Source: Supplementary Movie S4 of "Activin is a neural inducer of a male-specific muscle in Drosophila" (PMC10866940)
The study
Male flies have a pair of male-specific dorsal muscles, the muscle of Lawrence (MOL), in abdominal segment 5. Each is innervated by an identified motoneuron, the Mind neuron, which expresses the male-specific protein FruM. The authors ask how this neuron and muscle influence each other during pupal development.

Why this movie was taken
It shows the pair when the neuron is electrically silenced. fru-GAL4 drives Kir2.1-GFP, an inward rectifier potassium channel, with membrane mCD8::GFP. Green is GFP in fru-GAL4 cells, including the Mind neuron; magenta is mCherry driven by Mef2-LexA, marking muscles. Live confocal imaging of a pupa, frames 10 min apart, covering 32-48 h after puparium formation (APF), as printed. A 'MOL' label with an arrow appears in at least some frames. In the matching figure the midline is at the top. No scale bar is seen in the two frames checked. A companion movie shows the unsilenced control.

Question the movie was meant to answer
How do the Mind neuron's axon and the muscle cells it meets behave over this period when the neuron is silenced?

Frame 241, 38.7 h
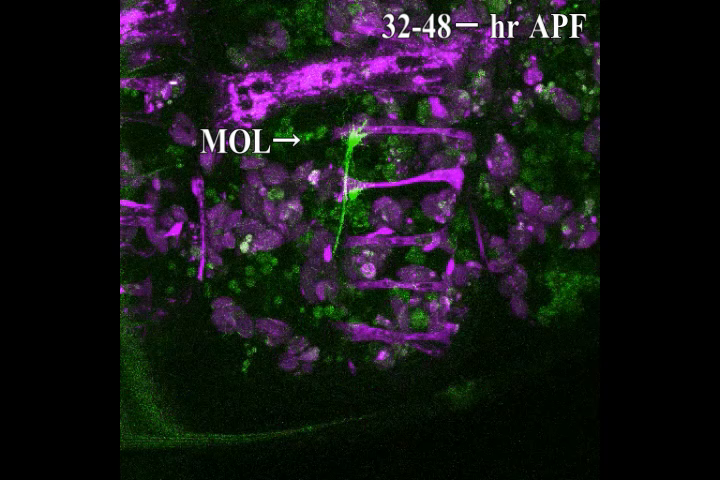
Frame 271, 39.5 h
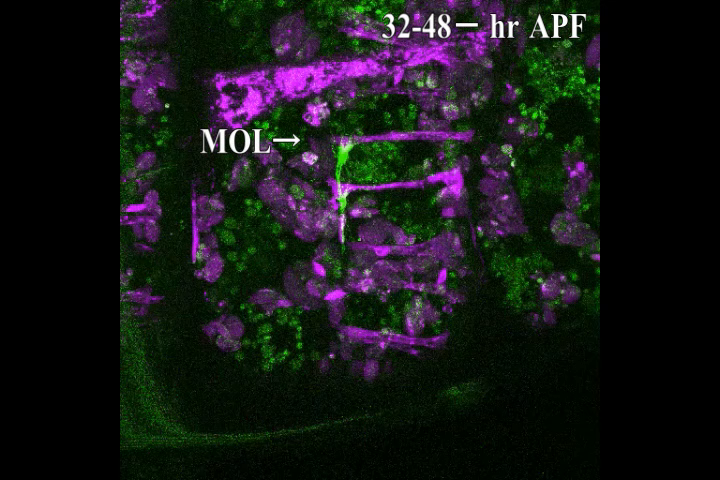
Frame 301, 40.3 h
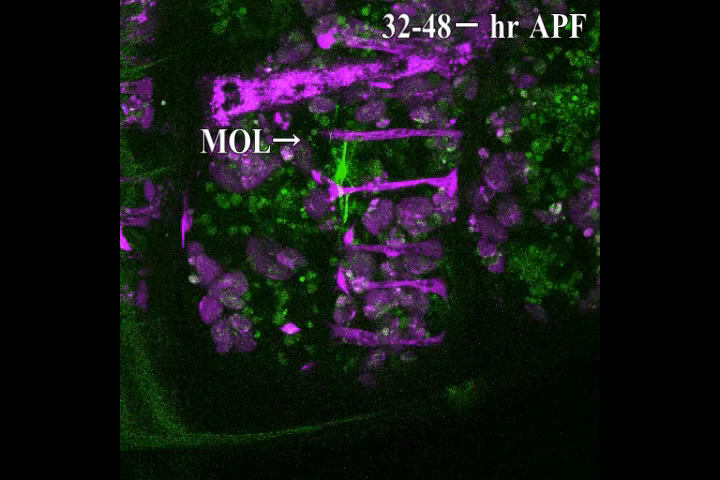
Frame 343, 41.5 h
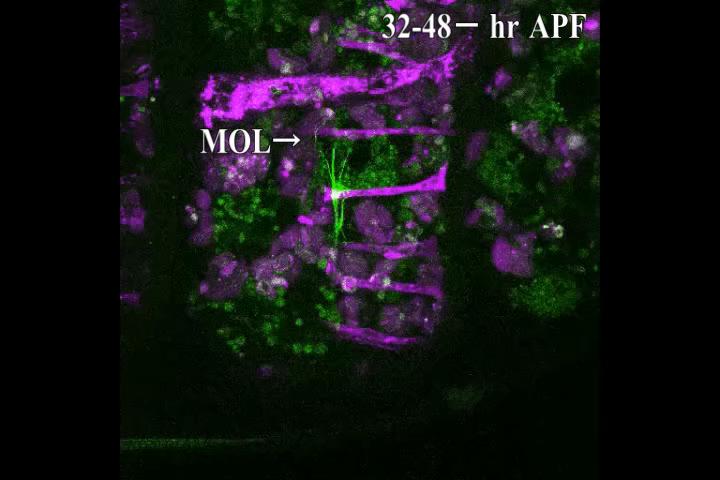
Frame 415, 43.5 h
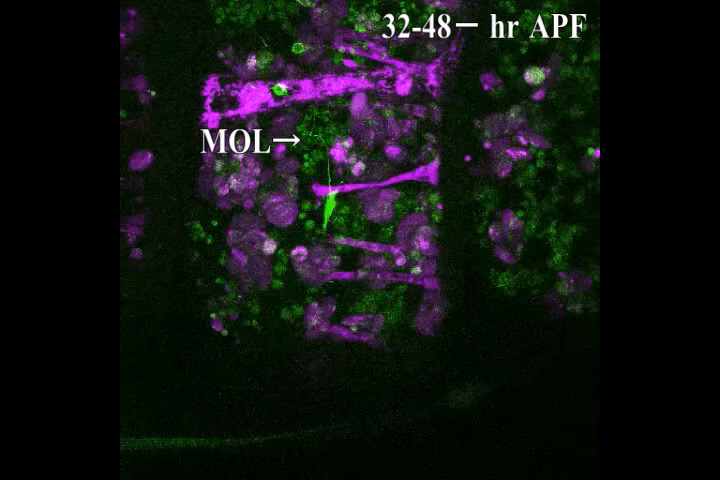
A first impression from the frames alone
The thinned MOL lets go at both ends and recoils into a compact body within about half an hour. The fibre spans the segment at 41.5 h. It is slack by 41.7 h, about half its length by 41.8 h, and a compact Mef2-positive body by 42.0 h. This is far faster than the earlier thinning, so the end of the muscle looks like a mechanical threshold event, not continued atrophy. The neighbouring myotube stays sharp and straight, which argues against a focus jump. Inference: the fibre carried tension and its tendon attachments, or the fibre itself, failed once it was thin. Detachment followed by death and death followed by detachment are both open.

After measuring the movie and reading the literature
Doomed fly muscle shortens into a ball
In one fly pupa with a silenced nerve cell, the last strand of a male-specific muscle shortens to a small thick ball within about 30 minutes; the source paper prints these same four images and calls it fragmentation.

First, what could not be tested. The movie has no tendon, death or calcium marker, samples every 10 min, and is the only silenced pupa in the paper's movies. Detachment, tension and cause therefore remain inference.

What is seen is one event (1 of 1 measured MOL strands). The last strand of the muscle of Lawrence measures 129, 125, 63 and 28 px in four consecutive images, then 21 px. Its middle almost doubles in width and its cross-summed signal more than doubles, so the flanks did not simply fade: material moved inward. The neighbouring myotube is unchanged, which excludes a general focus change. On the other side, masked total signal falls by about two thirds, so loss or fragmentation also contributes.

Three parts of the first reading do not hold. The sag at 41.67 h is no larger than earlier bends. Tails and blobs near the old ends mean that the strand may have broken inside its ends instead of letting go. And it was not thinning: over the preceding two hours width, if anything, rises (+1.3 px/h, p 0.055) and brightness shows no trend. A failure set by thinness is unsupported; earlier thinning was largely abrupt loss of a sister strand.

Tension is possible. Normal abdominal myotubes recoil within a second when laser-cut at 36-40 h and begin stable attachment near 40 h. But 10-20 min is slow for such recoil, and contraction during cell death fits as well. The axon is another candidate: green signal below the strand falls from 210 to 128 over 50 min and to 68 in the interval before shortening.

I also tested whether this is how other myotubes go. Both comparison myotubes, one in S4 and one in the unsilenced S3, shorten without thickening, so 1 of 3 shows the compact collapse. The MOL itself stays in all three unsilenced movies. With one silenced pupa this cannot be called a property of silencing.

The paper already prints the event. Fig. 4N-Q are these images, timed 1 h 20 min later than the linear movie clock, and the text says the second myotube fragmented. Fig. 3 shows only the adult loss. Detachment with rounding is known for other fly muscles. What remains is a small refinement: in this pupa 'fragmented' includes shortening into one compact body. I score it low.

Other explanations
1. Cell death first, with apoptotic contraction and end breakage as consequence: 0.5, overlapping with the best explanation. For: phagocyte-like cells at both ends, signal loss, paper's wording. Against: nothing decisive; untested.
2. Clean tendon detachment, then death: 0.25. For: smooth compact body; AMPK-alpha-silenced larval-derived muscles detach and form spheroids. Against: tails and blobs at the old ends.
3. Fragmentation in place, the middle merely surviving: 0.15. For: debris, two-thirds fall in masked signal. Against: the middle doubles in width and cross-summed signal.
4. Focus shift or movement out of depth: 0.03. Against: neighbour unchanged, continuous stages.
5. Phagocytes sever or pull the ends: 0.1. They touch both ends but are common everywhere in the field.
6. Axon release as trigger: 0.2. Peak green signal in a band below the strand falls from 210 (40.67 h) to 128 (41.5 h), then 68 (41.67 h), before the strand shortens. One event; decline precedes, cause untested.

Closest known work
Nearest: PMC10866940 (source, opened): same event and images, called fragmentation. Left as new: only the measurement that the strand shortens and thickens into one body, in one pupa. PMC4855724 (opened): AMPK-alpha RNAi larval-derived abdominal muscles lose attachment and round into spheroids before disappearing; same shape sequence, different muscle and cause, over hours. PMC5399620 (opened): laser cuts show tension in normal abdominal myotubes at 36-40 h; imposed cut, no loss. PMC12045603 (opened): weak tendon cells in form3 larvae let muscle tips snap back and round. PMC6030163 (opened): smaller rounded larval muscles mark onset of histolysis. PMC4095857 (abstract only): perdido RNAi in muscle causes adult abdominal muscle detachment.

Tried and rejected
Focus or drift artefact. Repeated or spliced frames: changes every 6 frames, as expected for 10 min sampling, plus small codec changes. Sag as a distinct stage. Gradual thinning to a threshold: no thinning trend. Same collapse in other myotubes: lowest A5 myotube in S4 shortens from about 80 to 18 px over 361-445 with width 8 to 7 px and cross-sum 840 to 652; S3 control non-MOL myotube goes from 90-98 px (397-403) to 51 px (409), width about 8-9 px, cross-sum 487-542 to 507, then varies 25-99 px as the mask merges with other cells. Earlier first strand of S4: bow, lump, then several bodies, by eye only, not measured. MOL masks after frame 379 merge with other cells.

